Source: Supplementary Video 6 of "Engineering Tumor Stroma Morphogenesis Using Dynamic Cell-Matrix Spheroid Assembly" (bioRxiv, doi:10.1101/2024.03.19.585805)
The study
The authors culture colorectal cancer cell lines (mouse MC38 and CT26, human HT-29) in ultra-low attachment round-bottom 96-well plates, alone or with a low concentration of extracellular matrix (ECM): decellularized, pepsin-digested pig small intestine submucosa (SIS), type I collagen or Matrigel. They ask how the added matrix affects the cultures.

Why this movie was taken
It is one of a set of live time-lapse movies comparing cell lines and matrix conditions. By its file name it shows CT26 mouse cells with SIS ECM, days 0 to 3. The working SIS ECM concentration is 125 µg/mL, with about 2,500 cells seeded per well as a single-cell suspension. Grey-level transmitted-light images of one well, single panel, with no fluorescent marker; 10x objective. Imaging began within 5 min of plating, with images every 15 min and pauses for feeding; the exact time per movie frame is uncertain (192 frames). No clock or scale bar is evident.

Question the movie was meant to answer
How do CT26 cells arrange themselves over the first days when SIS ECM is present in the medium?

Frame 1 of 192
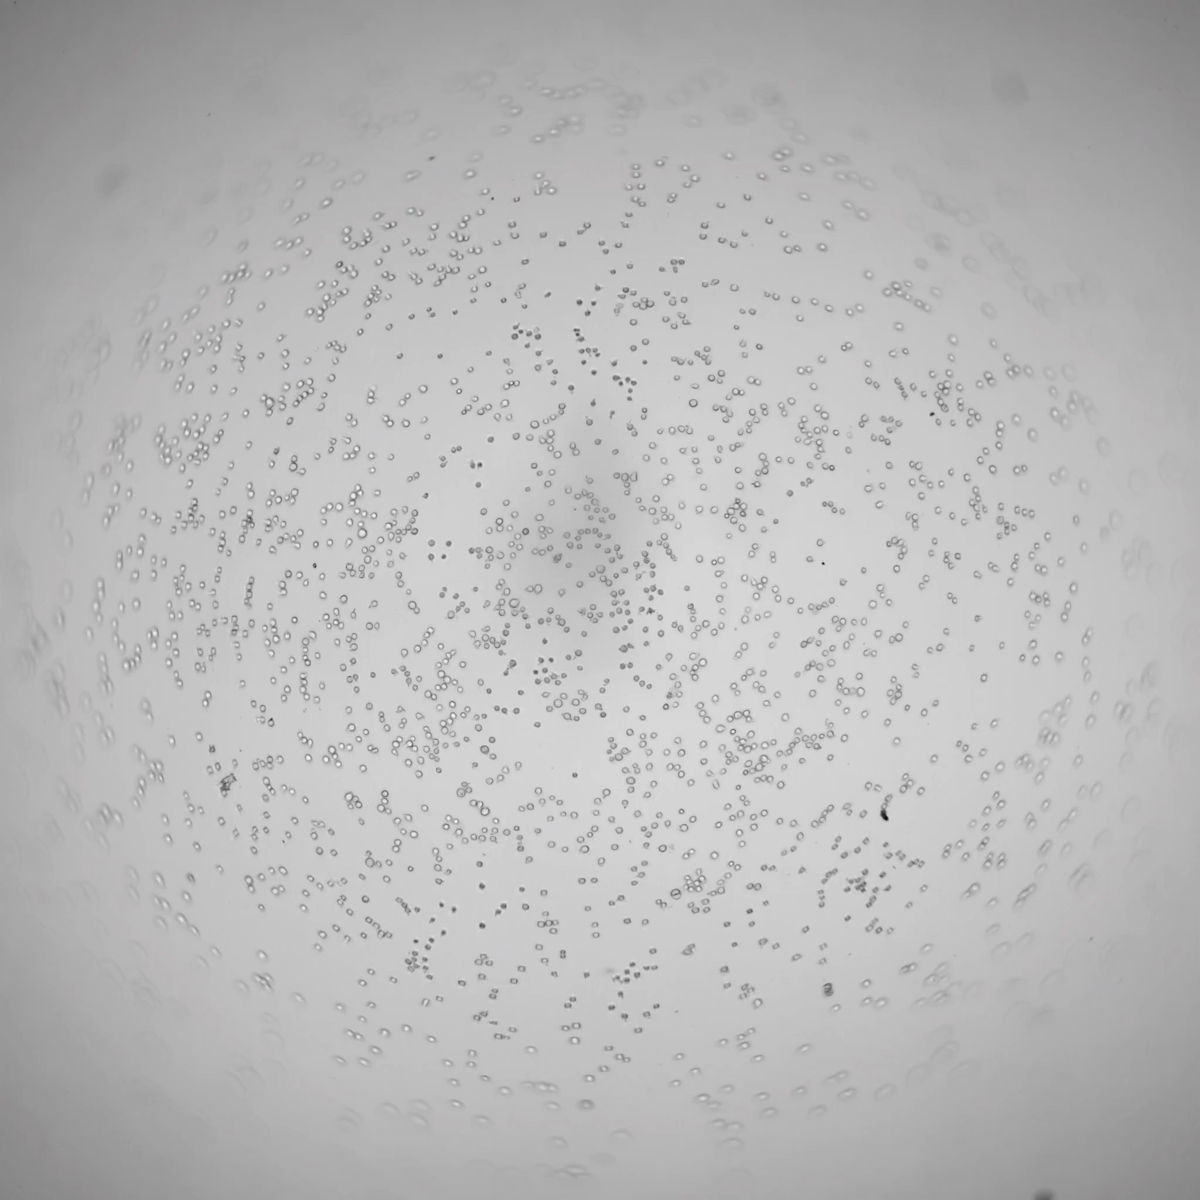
CT26 cells, a mouse colon carcinoma line, have just been dropped as single cells into a well whose ultra-low attachment coating denies their integrins a surface to grip. With no floor to spread on, the cells can bind only each other or the pepsin-digested SIS matrix in the medium. CT26 cells make no detectable E-cadherin, yet form neat spheroids, so other adhesion molecules must hold them together (PMC11079191). The matrix is largely collagen and is known from other work to assemble into fibrils at 37 °C and neutral pH; integrins can hold such fibrils, and actomyosin can pull on them. The experiment asks whether this sparse matrix lets scattered cells gather into one compact body, and how fast. Gravity along the curved floor could also collect cells, so inward movement alone would not prove active pulling.

At this moment the cells are unassembled. Nearly all are round and separate, with smooth outlines and no visible protrusions, as expected of cells detached and resuspended minutes ago. They lie across the whole bowl, those up the sloping wall blurring because they sit outside the focal plane. The few pairs and small groups probably reflect chance settling or incomplete dissociation rather than new adhesion. No matrix fibres are visible, but unlabelled thin fibrils could escape this contrast, so whether a network has formed remains open.

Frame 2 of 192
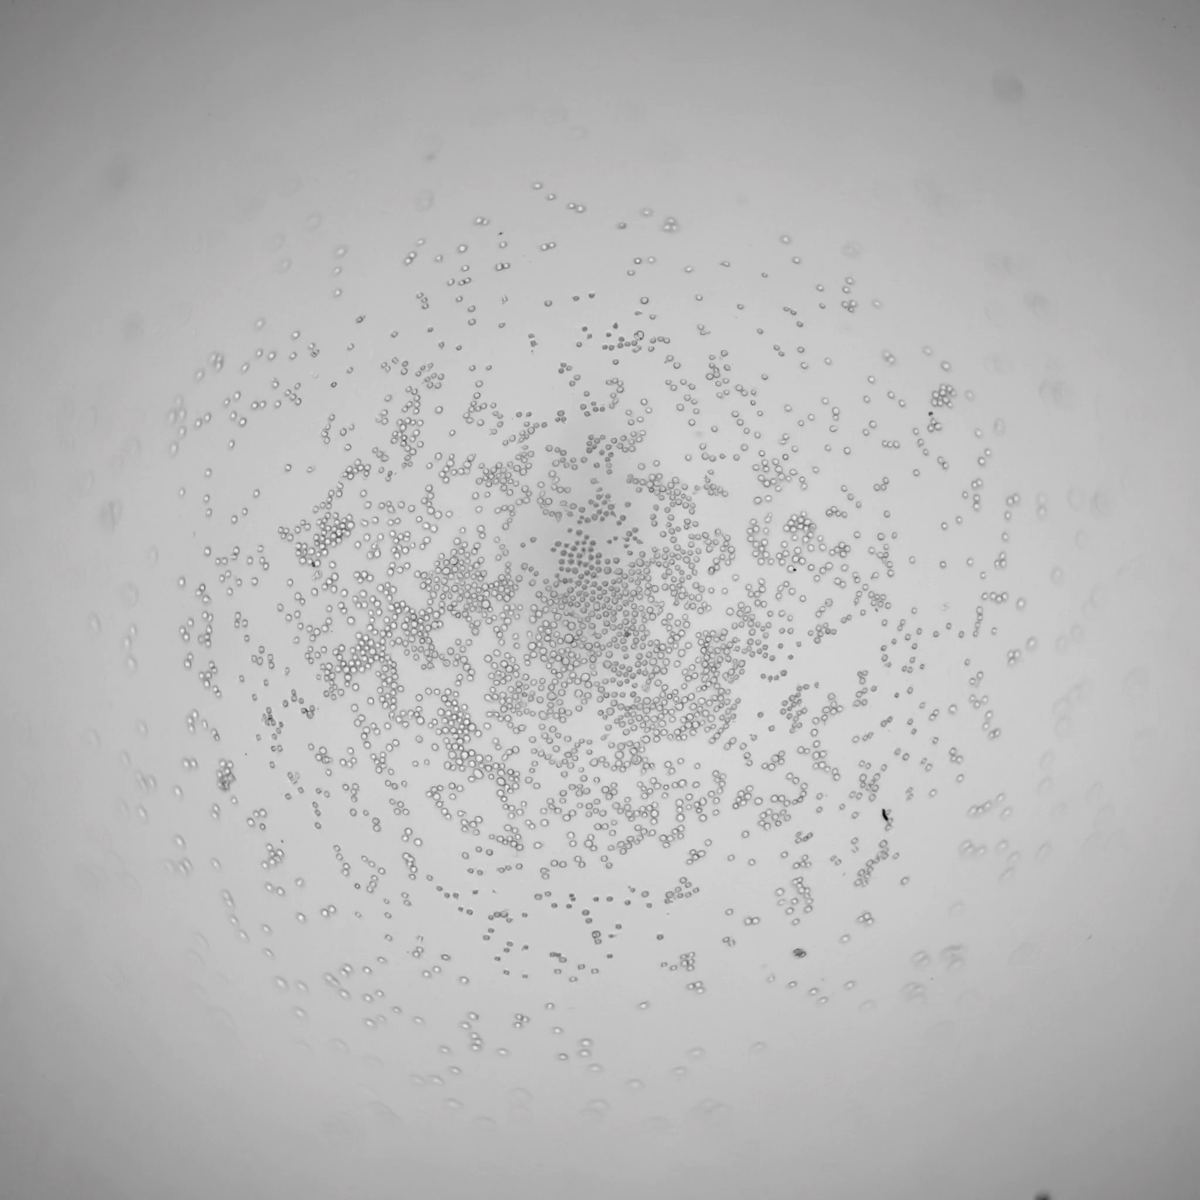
The CT26 cells are sinking and rolling down the curved floor, since a coating that denies them grip leaves little to resist gravity. The outer slope has thinned and the bottom of the bowl has become crowded. The central region also holds far more cells in focus than before, probably because late-settling cells have landed as well as others sliding inward.

Passive collection fits better than active pulling. Within one frame, probably about 15 minutes, cells converge from most sides yet remain round and individually outlined, with no visible protrusions or elongation along a shared axis. Cell-driven contraction would first need integrin attachment and force build-up. Slow currents in the medium may help.

Many cells now touch in loose patches and short chains, but clear gaps persist and nothing shows compaction, so firm cell–cell junctions cannot be inferred. Many cells still slide, so any SIS network is not yet stiff or connected enough to hold them all. It may already be slowing some, however: in the study's matrix-free CT26 well, most cells lie in one central disc by this frame, whereas many here are still spread over the slope. Crowding does bring the central cells within reach of one another.

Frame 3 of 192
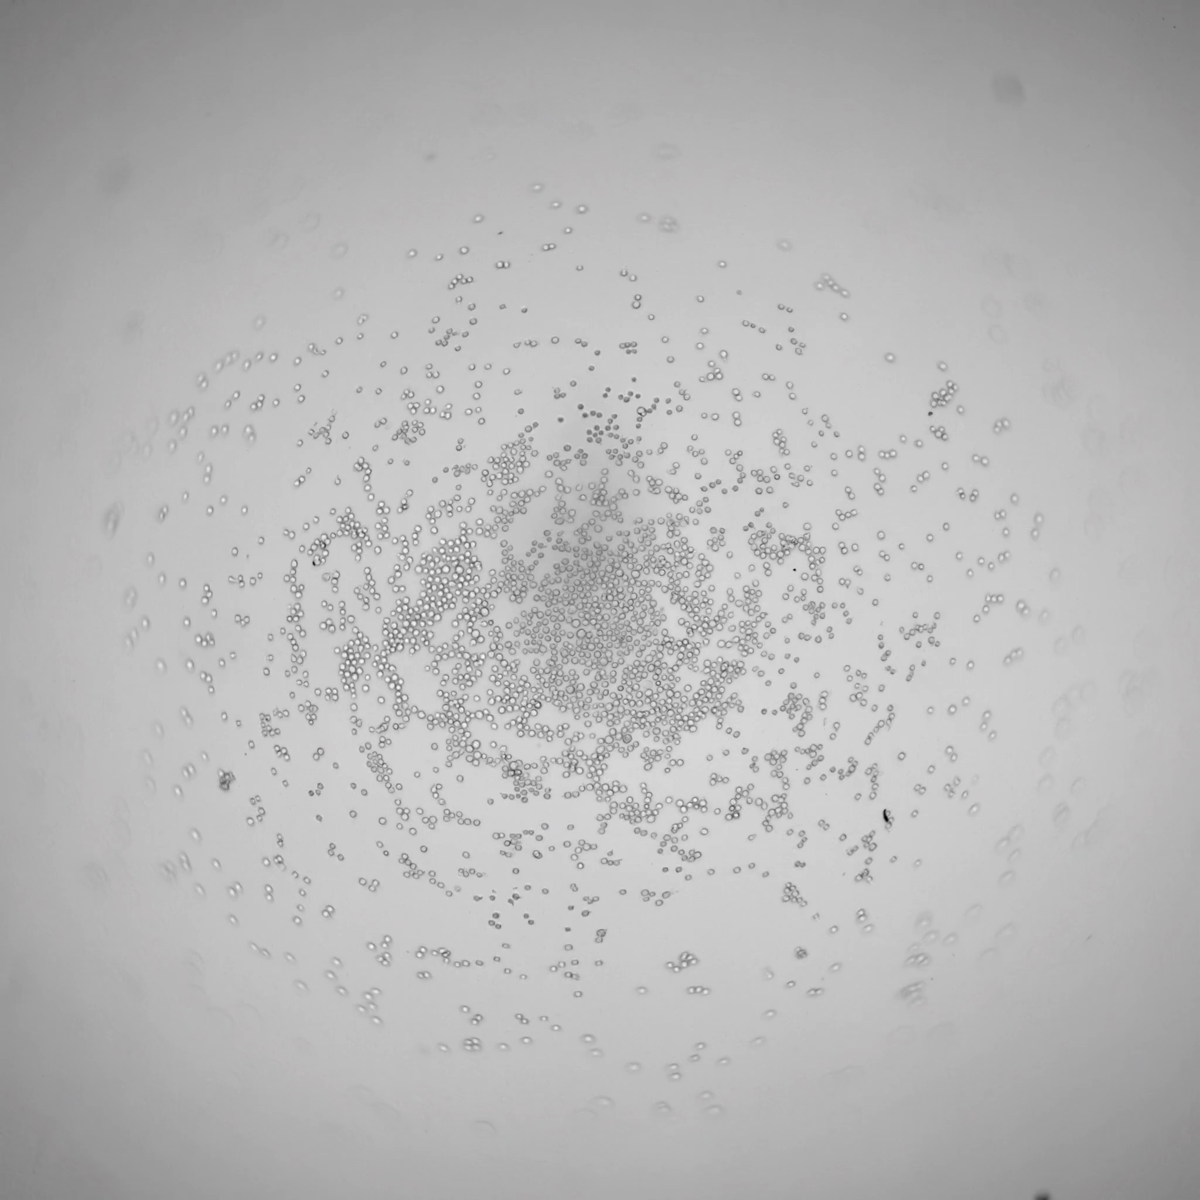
The CT26 cells continue to collect at the bottom of the bowl, where a broad, loosely packed sheet is replacing the patches seen before. Gaps in the central area have filled and a denser band has gathered beside it, while the surrounding zone has thinned. Most cells there have shifted too far to be followed one by one, and all are still round, so rolling and drifting still explain the gathering better than crawling or contraction.

Not every cell slides, however. Several singles and small clumps on the outer slope have kept almost the same positions, although the wall is steeper there. Friction or patchy sticking to the coating could hold them, but in the study's matrix-free CT26 well nearly all cells have reached the central disc by this frame. Young SIS fibrils are therefore the likelier restraint, although only one well of each kind can be compared.

Around the sheet, many cells lie in short chains and branched strings. Cells that stick weakly on contact would probably form such patterns, but individual outlines remain distinct and compaction is absent.

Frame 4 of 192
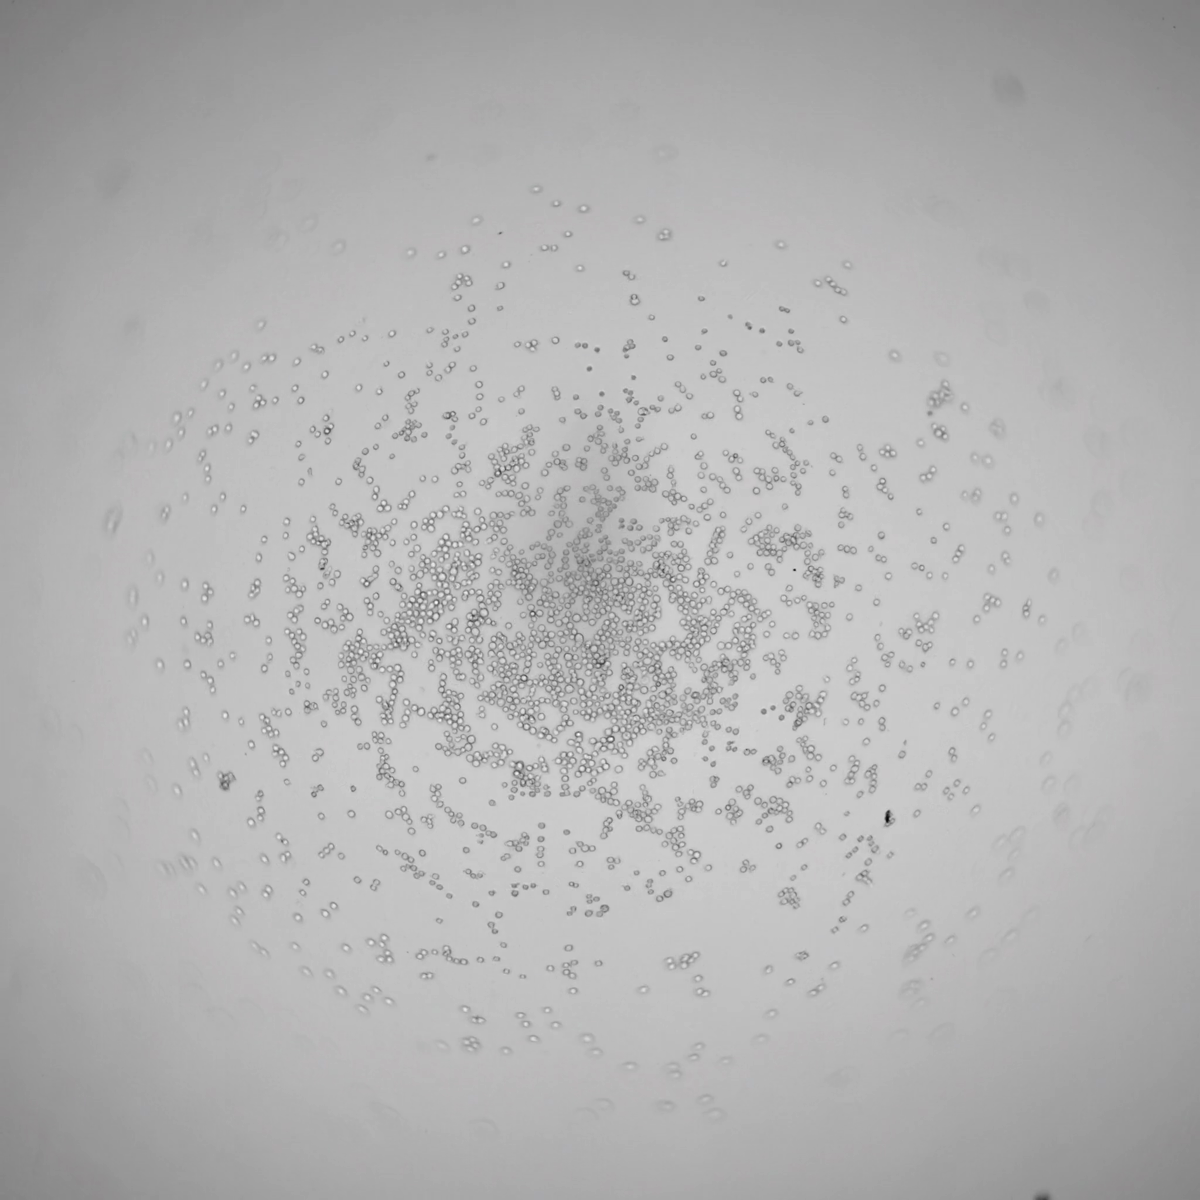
The CT26 cells are still reshuffling rather than bonding into a tissue. The dense band beside the centre has broken up into looser clumps and strings, and the central crowd has thinned on one side, with its cells now spread more evenly over the neighbouring floor. This corrects my picture of a steadily filling sheet: packing at the bottom is reversible, so most contacts there are too weak to count as firm cell–cell junctions. Gravity alone should not loosen a pile, so slow currents in the medium probably shift these cells too.

Farther out, many singles and clumps again hold almost the same positions. Their repeated stability strengthens the case for local retention, most likely by SIS fibrils because the matrix-free CT26 well has almost no such stragglers, though no fibril is visible. Some small groups nearer the centre also persist, and a few look darker where cells seem to overlap, perhaps early sticking or simple stacking. Cells remain round, with no visible spreading or coordinated contraction.

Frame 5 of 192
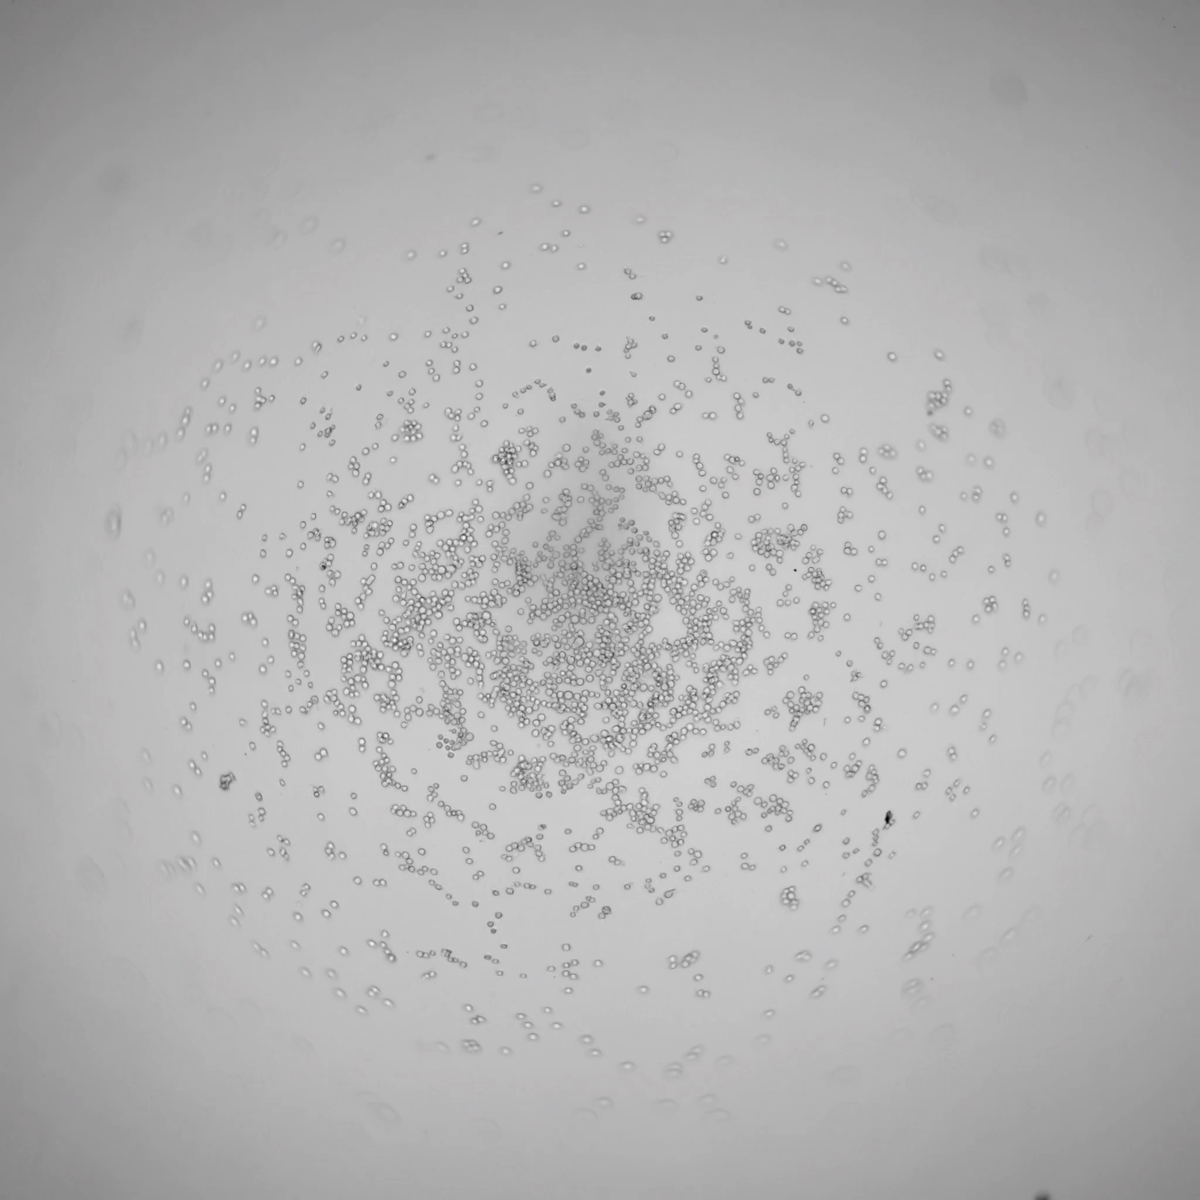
The CT26 cells are beginning to sort into small local clumps instead of piling further into one central mass. Above the centre, a loose patch has drawn into a tight knot with overlapping cells, and strings to either side have become rounder groups. Clear spaces have opened between groups and within the central crowd. Neighbours that collide and stick would produce this pattern, whereas gravity alone should keep filling the lowest point.

Several outer groups keep nearly the same members and positions, so some contacts now outlast the drift, although central cells still rearrange. CT26 cells lack E-cadherin (PMC11079191), so the bonds are probably other cell–cell adhesion molecules, or integrins on adjacent cells gripping shared SIS collagen. Passive rolling into contact remains possible too.

Cells stay round with distinct borders, so this is early clustering without visible compaction, and there is no well-wide inward pull yet.

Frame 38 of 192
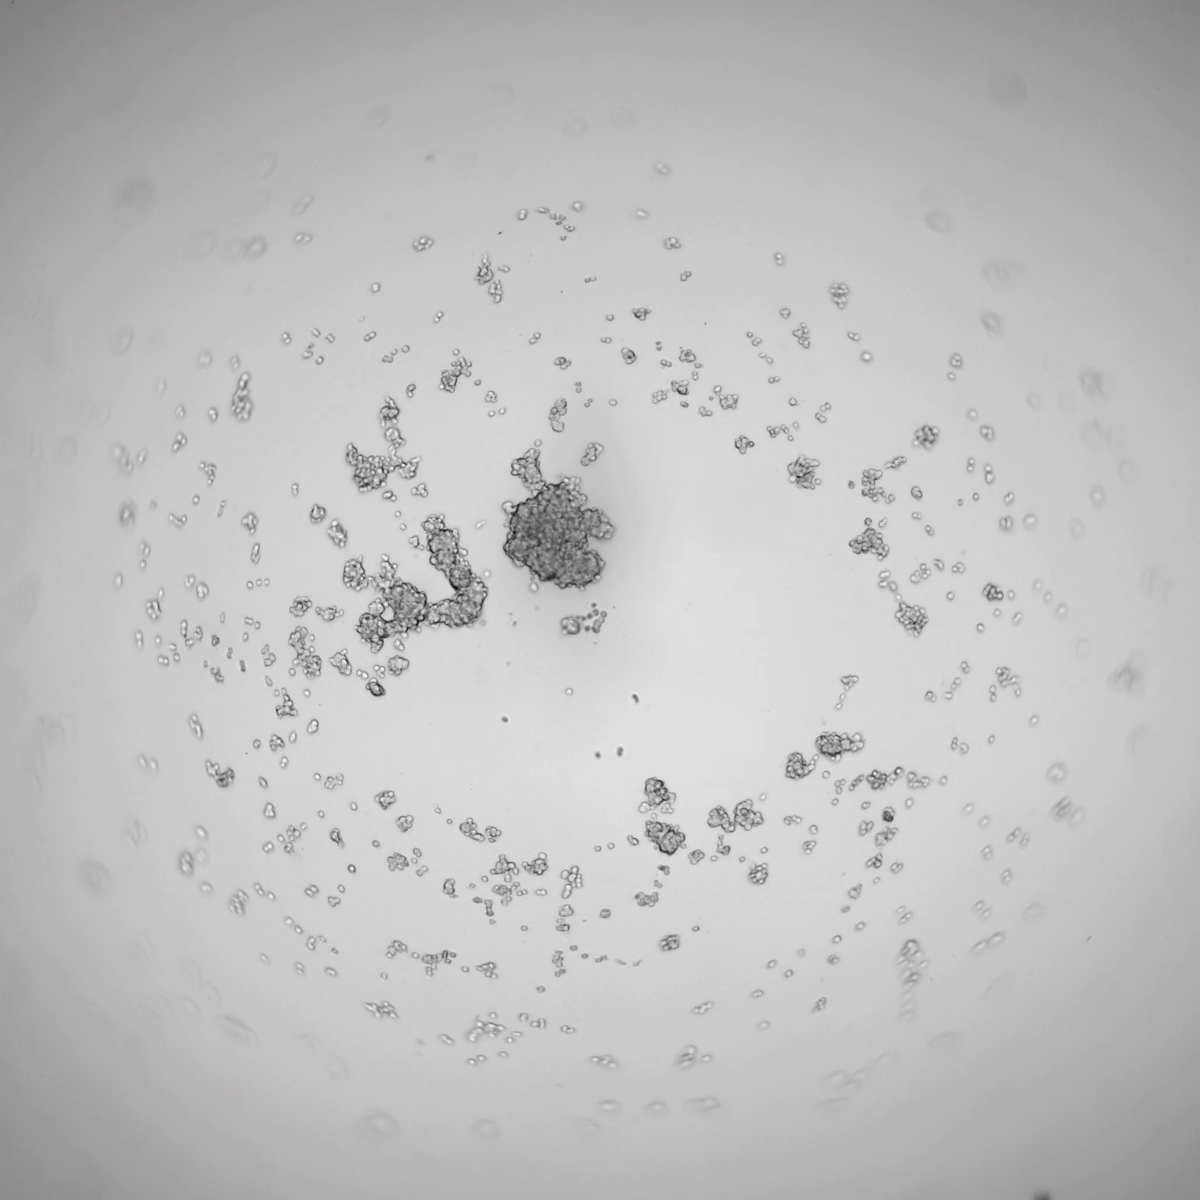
The CT26 cells have turned their loose, reversible crowd into cohesive tissue, first drawing together and then parting into separate pieces. Over roughly the first five hours, if frames are 15 minutes apart, clumps and chains joined into a branched network across the bottom, whose inner part crept inward while cells on the slope stayed almost still. Around frames 22–23 the chain linking the centre to the side group thinned and parted. By roughly nine hours the central part has packed into one dense, lobed body, where cell borders are hard to trace, and the side group has become a thick bent cord.

A connected network that shortens until a link breaks fits active contraction better than rolling or drifting clumps. Contacts must now be strong enough to hold stacked cells together, probably through integrins bridging SIS collagen, adhesion molecules other than E-cadherin, or both, with actomyosin drawing neighbours closer.

Soon after the break, clumps bordering the newly bare floor began to move outward, away from the lowest point. Released edges of a tensed network would do this, but no network is visible beyond the cells themselves. Outer cells have formed small clusters but remain scattered, so any pull is regional. The main body's lobes and knobbly edge show that rounding is incomplete.

